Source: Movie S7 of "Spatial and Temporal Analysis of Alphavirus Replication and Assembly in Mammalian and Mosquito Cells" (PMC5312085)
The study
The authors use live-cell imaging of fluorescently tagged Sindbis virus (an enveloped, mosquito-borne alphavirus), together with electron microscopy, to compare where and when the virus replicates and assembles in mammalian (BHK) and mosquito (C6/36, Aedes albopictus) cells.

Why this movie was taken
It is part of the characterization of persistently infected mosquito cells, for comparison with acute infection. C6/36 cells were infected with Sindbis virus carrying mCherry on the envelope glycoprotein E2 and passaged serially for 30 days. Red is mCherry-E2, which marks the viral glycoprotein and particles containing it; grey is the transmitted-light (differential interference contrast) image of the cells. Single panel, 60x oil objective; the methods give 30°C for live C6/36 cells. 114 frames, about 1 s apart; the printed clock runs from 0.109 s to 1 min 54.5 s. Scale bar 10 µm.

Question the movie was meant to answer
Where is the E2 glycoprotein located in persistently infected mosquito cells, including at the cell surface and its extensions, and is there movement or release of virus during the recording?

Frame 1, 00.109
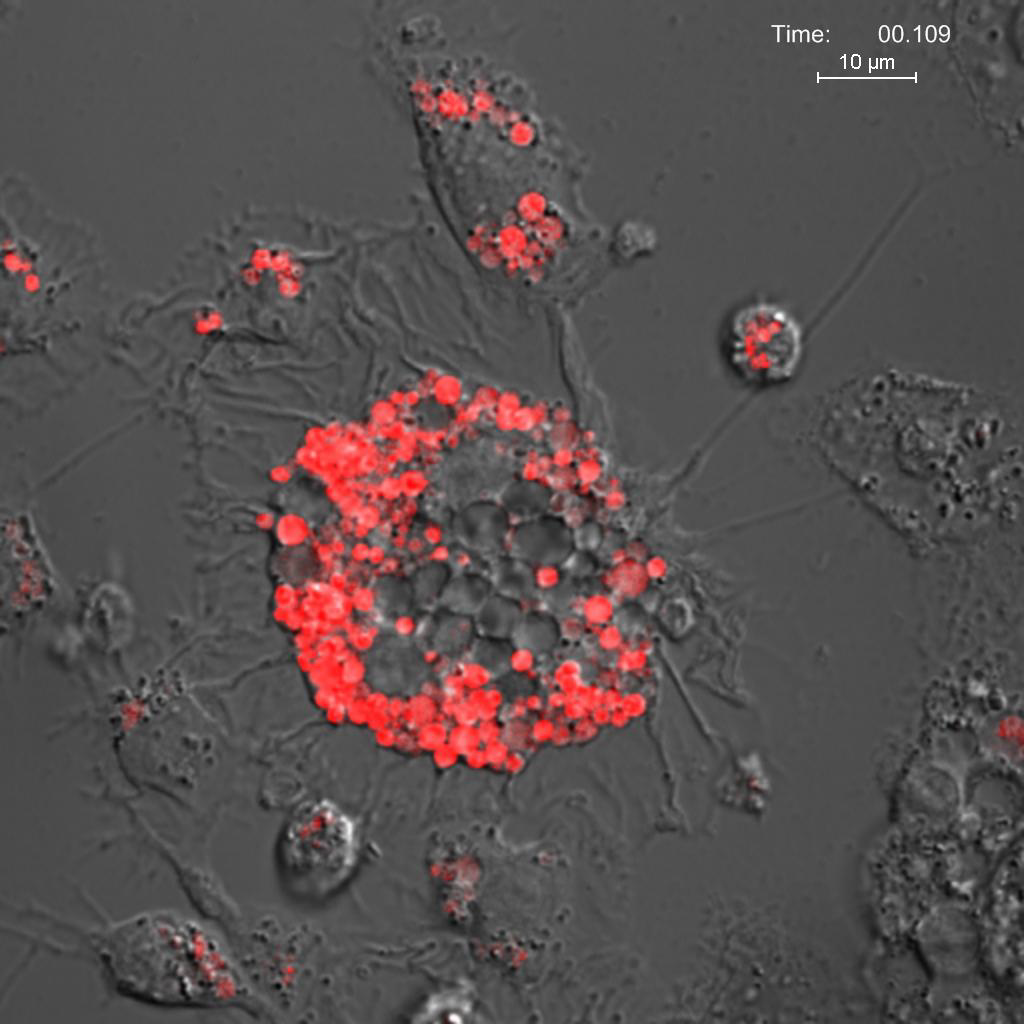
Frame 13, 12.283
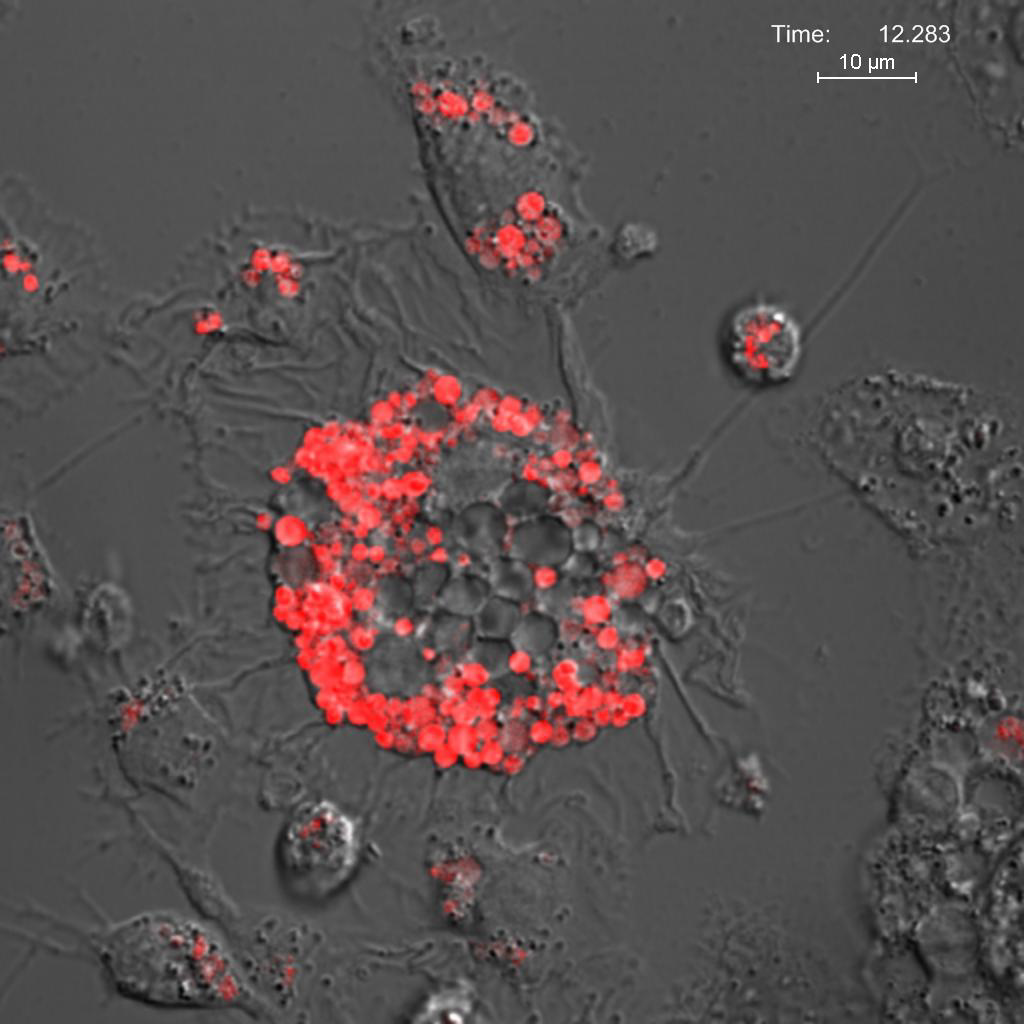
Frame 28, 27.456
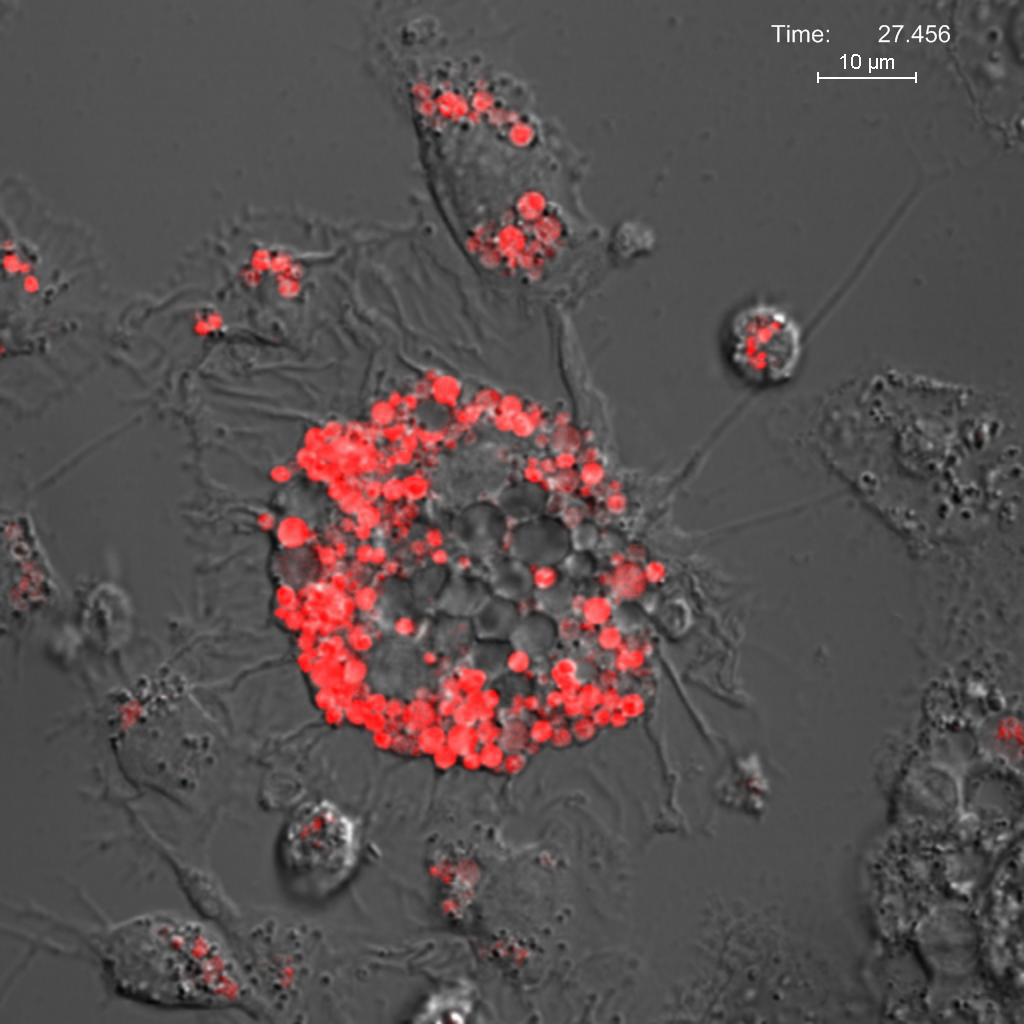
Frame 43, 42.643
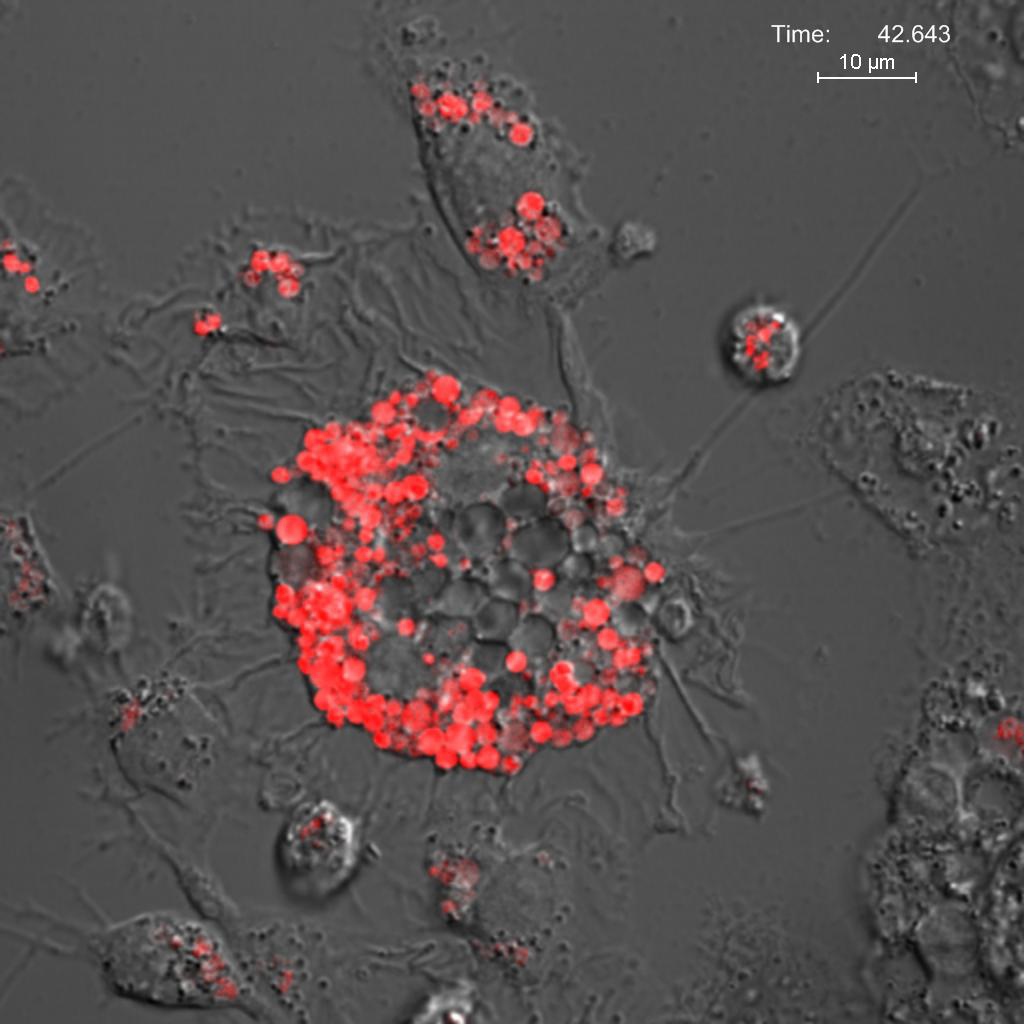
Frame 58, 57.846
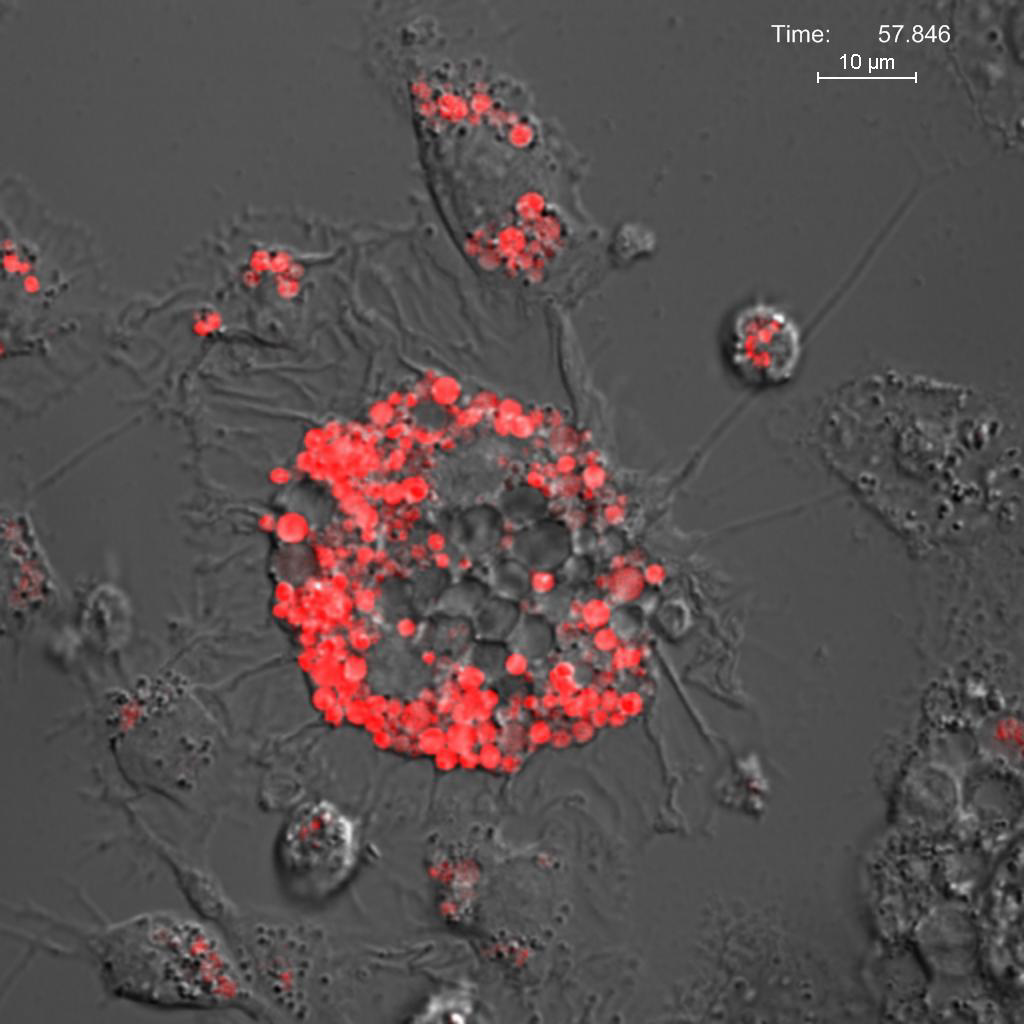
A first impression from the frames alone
Extreme differences in E2 load between neighbours in one persistently infected culture. The frames show one cell packed with E2 bodies, neighbours with small clusters, and a well-spread cell with almost none, and these differences last the whole movie. Persistent alphavirus infection in mosquito cells is known to run at reduced output, and antiviral RNAi and superinfection exclusion are established. The near-empty cell could be cured, resistant, newly divided or infected with genomes that lost mCherry. The giant cell could be a rare failure of control, or a terminal sink for glycoprotein that cannot be degraded. If a few such cells hold most of the E2, bulk measurements of persistence mainly report them.

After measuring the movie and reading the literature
One mosquito cell holds most visible viral glycoprotein
In one field of mosquito cells passaged with Sindbis virus for 30 days, one giant cell of 14 outlined cells carries about 84% of the displayed viral glycoprotein signal and a few neighbours show almost none, but newly infected cells of the same line also range from packed to empty, so nothing special to persistence is shown.

The tests that would decide the cause, viral RNA or anti-E2 staining, nuclear staining and random persistent fields, cannot be run here. One test that could be run came out partly against a persistence-specific reading: among whole cells, the top cell holds as much of the E2 in acute Movie S6 (0.87, 4 cells) as in persistent S7 (0.86, 8 cells), and the density difference loses significance (p = 0.12).

The contrast itself is real. One of 14 outlined cells holds about 84% of displayed E2, its elongated neighbour 7%, and the spread cell essentially none. Thresholds and gamma leave the giant at 81-91%, and bleaching and drift are small. The giant is four times larger than its neighbour, so density differs only 2.8-fold there, about 12-fold over the median of all outlines and 4.9-fold over that of whole cells. Most large contrasts last the recording, although three dim or rounded cells lose about a quarter of their signal. The recording is under two minutes and says nothing of fate.

Dark does not mean free of E2. The background is clipped to zero, and the three darkest of 14 outlines lie at the frame edge; all eight whole outlines carry some E2.

Acute cells vary too. S5 and S6 run from zero to densely packed with MOI 50 stated, and Figs 4F and 7J, K show it. What remains for S7 is shape: one of 14 outlines above half maximum, against five of nine and five of eight, p = 0.005 over all outlines. Raising the display floor on the acute movies does not reproduce this fully, but S6 moves toward it. Uncalibrated displays, cut cells and a probably selected field leave it a lead.

Mechanism is untested. Antiviral RNAi is unlikely, because C6/36 lack an effective response to Sindbis. Cure, resistance, division and mCherry loss cannot be separated. Two nucleus-like areas suggest, without proof, fusion or failed division of the giant cell. A vacuolated, nearly dark cell or group shows that vacuoles alone do not imply E2.

The paper prints this field in Fig 8A and a similarly dominated z-stack in 8B, but discusses only vacuolar location and reduced bulk output. Dengue-persistent C6/36 scored 100% antigen-positive, a different virus and a yes/no score.

Verdict: observation confirmed for one field, cause undecided, ordinary infection heterogeneity most likely.

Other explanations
Not exclusive, since they concern different cells. 
1. Uninfected, cured or resistant cells (about 30% that at least one dark cell is so). For: 3 of 14 outlines below 1. Against: clipped floor; all 8 whole outlines carry some E2; no RNA or antibody test. 
2. Antiviral RNAi: about 3%. C6/36 lack an effective RNAi response to Sindbis, as the authors note. 
3. Genomes that lost mCherry: about 15% for some dark cell. Plausible, untested; acute dark cells need no such cause. 
4. Giant cell as failed control or terminal glycoprotein sink: about 20%. For: E2 confined to vacuoles, authors infer lysosomal degradation. Against: acute cells are similarly packed; no accumulation in the film (0.95 last/first). 
5. Fusion or failed division of the giant cell: about 30%. Two smooth nucleus-like areas in DIC, but large clear vacuoles lie beside them and there is no DNA stain. 
6. Focus or display artefact for the whole effect: about 5%. Fig 8B z-stack also has one dominant cluster, same field not stated. Clipping does shape the dark end: raised floors increase skew in S6. 
7. Autofluorescence: about 5%; no uninfected control.

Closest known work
Nearest, opened: PMC5312085 (source): same field, vacuolar E2 and reduced bulk output. Left as new is only the count: one of 14 outlines holds about 84% of displayed E2. 
PMC2964293 (opened): C6/36 lack effective RNAi against Sindbis; no persistence imaging. 
PMC13124052 (opened, passages): chikungunya in C6/36 and U4.4, protein decline and translational repression up to 7 days; bulk, no single-cell load in the passages read. 
PMC2995469 (opened, passages): dengue-persistent C6/36 scored 100% antigen-positive; other virus, yes/no score. 
PMC10536104 (opened, passages): dengue-persistent C6/36 resist superinfection; acute dengue forms syncytia. 
PMC7660575, PMC10500260 (abstract only): alphavirus superinfection exclusion. 
Older work on a small producing fraction in persistent Sindbis mosquito cultures is recalled, not found in the searches: a lead only.

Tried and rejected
Bleaching, drift: about 5% loss, 2-3 px. Threshold or gamma: share 81-91%. Size alone: density still differs 2.8-fold or more. Vacuolation as predictor: not supported, one vacuolated cell or group nearly dark. Display clipping as source of skew: raised floors in S5 leave it flat (1.7 to 1.9), in S6 raise it (2.0 to 5.3 all, 2.4 to 6.0 whole), so only partly excluded. One dominant cell as special to persistence: rejected, acute S6 whole-cell share 0.87. Antiviral RNAi: rejected for this line. Absolute intensity between movies: density comparisons, including both p-values, are uncalibrated and only indicative.

